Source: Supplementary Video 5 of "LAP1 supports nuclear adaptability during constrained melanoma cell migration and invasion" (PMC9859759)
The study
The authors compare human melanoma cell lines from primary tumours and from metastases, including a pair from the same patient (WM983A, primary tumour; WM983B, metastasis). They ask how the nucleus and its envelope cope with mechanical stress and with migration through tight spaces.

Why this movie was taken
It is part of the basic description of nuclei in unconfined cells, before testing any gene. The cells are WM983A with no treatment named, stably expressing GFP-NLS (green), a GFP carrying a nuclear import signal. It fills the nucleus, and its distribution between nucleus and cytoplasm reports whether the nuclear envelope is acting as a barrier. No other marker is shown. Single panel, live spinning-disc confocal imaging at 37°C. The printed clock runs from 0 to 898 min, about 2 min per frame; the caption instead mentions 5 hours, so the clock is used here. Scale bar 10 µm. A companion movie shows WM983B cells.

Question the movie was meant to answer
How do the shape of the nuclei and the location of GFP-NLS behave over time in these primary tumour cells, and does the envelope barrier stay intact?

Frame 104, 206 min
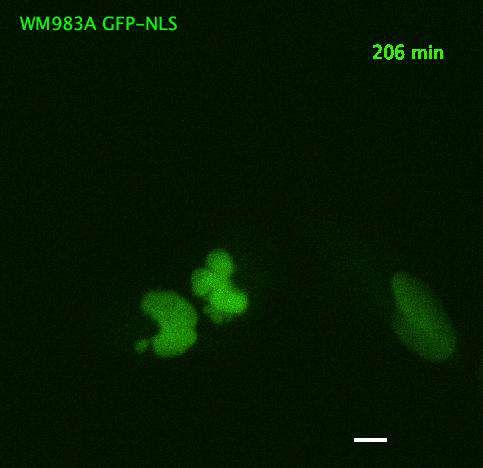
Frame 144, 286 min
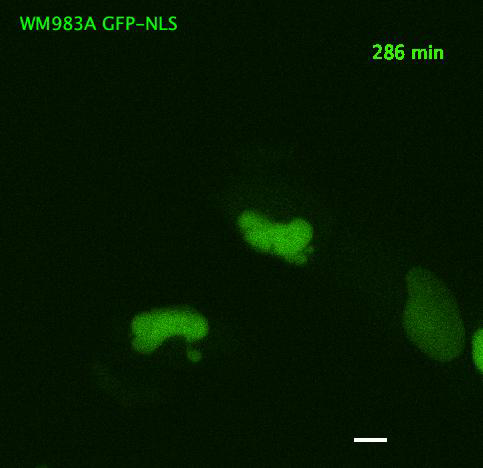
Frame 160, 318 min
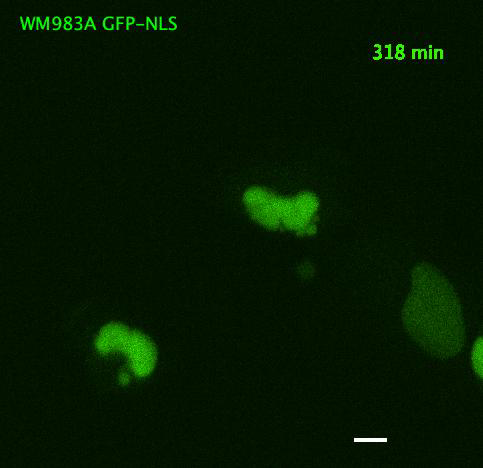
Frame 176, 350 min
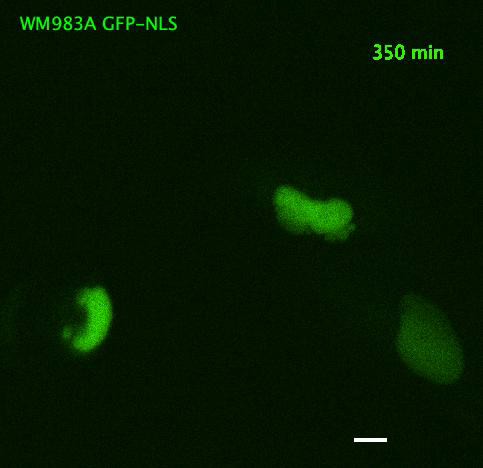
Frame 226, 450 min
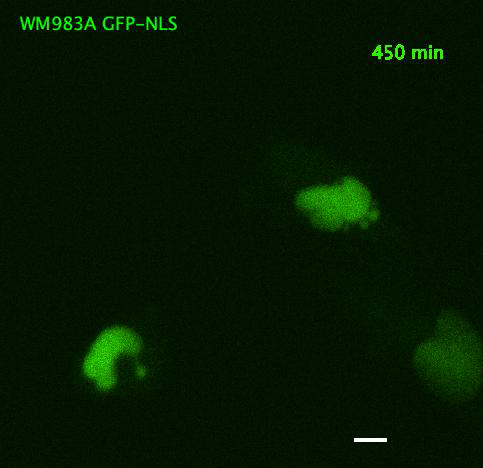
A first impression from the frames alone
The protrusion collapses as the nucleus ruptures and re-forms after repair. Seen: an arc lies ahead of the lobed nucleus at 230 min. The notes record it collapsed by 246 min, just after the large leak. A broad arc is back at 282 min when the nucleus has refilled, and an arc is present again at 384 min, shortly after the 356-372 min spills. Inference: rupture may feed back on cell motility, for example through calcium, released nuclear factors or a contractility surge. Alternatively, one surge of contraction both retracts the front and bursts the nucleus. The order within 2 min cannot be resolved, and leaked reporter could mask a faint arc.

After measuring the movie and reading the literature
Cell front pulses with or without nuclear rupture
In this movie the front of a melanoma cell appears and disappears roughly every quarter of an hour, usually with no nuclear leak (18 of 22 times), so its collapse just after one large leak needs no special link to that leak.

What could not be tested comes first: there is no membrane, actin or calcium marker, frames are 2 min apart, and only two leaks began with a front arc in view. In both, at 62 and 244 min, the arc was gone in the next frame. With a normal chance of loss of 0.29 per frame, that happens by luck about 8% of the time. It does not establish a link, but it counts against pure coincidence.

The first reader saw an arc at the front of a cell with a lobed nucleus, saw it vanish after a leak, and saw it back after refilling. Those frames are right, but too few were sampled. Brightening every frame shows a recurrent front, probably a ruffle holding a trace of cytoplasmic GFP. Before the large leak it comes and goes twice in half an hour: on 214-218 min, off 220-224, on 226-232, off 234-238, on again at 240. At 244 min the nucleus ruptures with this third protrusion at full reach, lit twice as brightly by leaked reporter. Two minutes later the outline is shorter, so this retraction is real.

It is also on schedule. Tip peaks fall at 216, 230, 244, 264, 282 and 296 min. The next front is forming at 258-264 min, with the nucleus still leaking, so the front does not wait for repair. It retracts again at 270 and 288 min with no new leak. At 356 min there was no arc to lose, and one grew as the leak declined.

In clean stretches of the movie, 18 of 22 arc episodes in this cell and 20 of 23 in its neighbour were leak-free, lasting a median of 8 and 7 min. The rupture episode lasted about as long. In the companion WM983B movie, 0 of 10 leak onsets in one cell was followed by unusual shrinkage, by a measure that leak still inflates.

Contraction may have contributed at 244 min: the cell changes shape and parts from its neighbour, and the paper finds fewer ruptures under ROCK inhibition. Ruptures are not closer to front peaks than chance overall (p = 0.46, five leaks, weak).

In two cells the nuclear section is dimmer and slightly larger with the front out: mild flattening or a vertical shift. Widening by protrusions is known, as are untriggered lamellipodial cycles of 10-12 min.

The paper plots the ruptures and apparently shows this cell; figures and supplements opened do not treat the front. Commitment: ordinary cycling coinciding with a rupture, about 80%; rupture-driven collapse, about 5%.

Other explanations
1. Rupture makes the front collapse (calcium, nuclear factors, contraction). About 5%. For: 2 of 2 arcs present at leak onset (62, 244 min) gone next frame, about 8% by chance. Against: 18 of 22 episodes end without leak; front re-forms during the leak; no arc to lose at 356 min; 0 of 10 shrinkages in Video 6. A change in collapse probability is not excluded.
2. One contractile event both retracts the front and bursts the nucleus at 244 min. About 20% as a contributor; overlaps with the best explanation. For: whole-cell shape change and separation; the same 2 of 2; the paper's ROCK-inhibitor result. Against as a general rule: leaks at 244, 356, 372, 468, 872 min are 0, 16, 0, 6, 0 min from the nearest tip peak, mean 4.4 against random 4.8, p = 0.46. Three of five at 0 min is not informative because leaked GFP itself makes a tip peak. Contractility not measured.
3. Leaked reporter hides a persisting arc. About 3%: the arc brightens and the lit outline shortens.
4. Focus or stage jump. About 4%: cells are not in phase. The frame 123-124 and 126-127 differences are large but visible as leak and cell movement.
NEEDED BUT NOT POSSIBLE HERE: membrane or actin label, seconds-scale imaging, calcium reporter, laser rupture.

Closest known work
Nearest: PMC3914813 (opened), Formation of Transient Lamellipodia: model of whole-lamellipodium formation and collapse, with cycles of about 10-12 min cited from epithelial cells and similar behaviour in melanoma cells. Same: the front grows and collapses without an external trigger. Differs: period here 15-20 min; no actin label; no rupture. Left as new: only that one rupture coincided with one cycle.
PMC5527285 (opened): excess contractility ruptures nuclei, leaks last 15 min on average, 2-min frames, HeLa; no front timing in passages read.
PMC8730821 (opened): reversible protrusions near the nucleus reversibly widen it; no rupture timing in passages read.
PMC7380942, PMC8942371 (abstracts only): Rac1/RhoA and protrusion-retraction cycles; no rupture.
PMC6870954 (tried, not available).
PMC9859759 (source, opened).

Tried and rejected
Masking by leaked GFP: rejected. Field-wide focus cycle: unlikely. Ruptures locked to front peaks: not supported, p = 0.46, n = 5, weak and biased toward finding it. Arc present 2 min before leak, 6 of 7 against 71% of all frames: uninformative, contaminated. Whole-movie loss counts and the lower loss hazard of 0.11 per 2 min from them were replaced by clean-window counts, because debris at 288-330 min and neighbours later merge episodes; with the contaminated 0.11 the 2 of 2 would look rarer (about 1%). Small ratio rises in the neighbour at 32-58 min occur while the cells touch and were not called ruptures. Signals at 540-620 min are contamination. Fixed-threshold footprint in Video 6 discarded because leak inflates it.

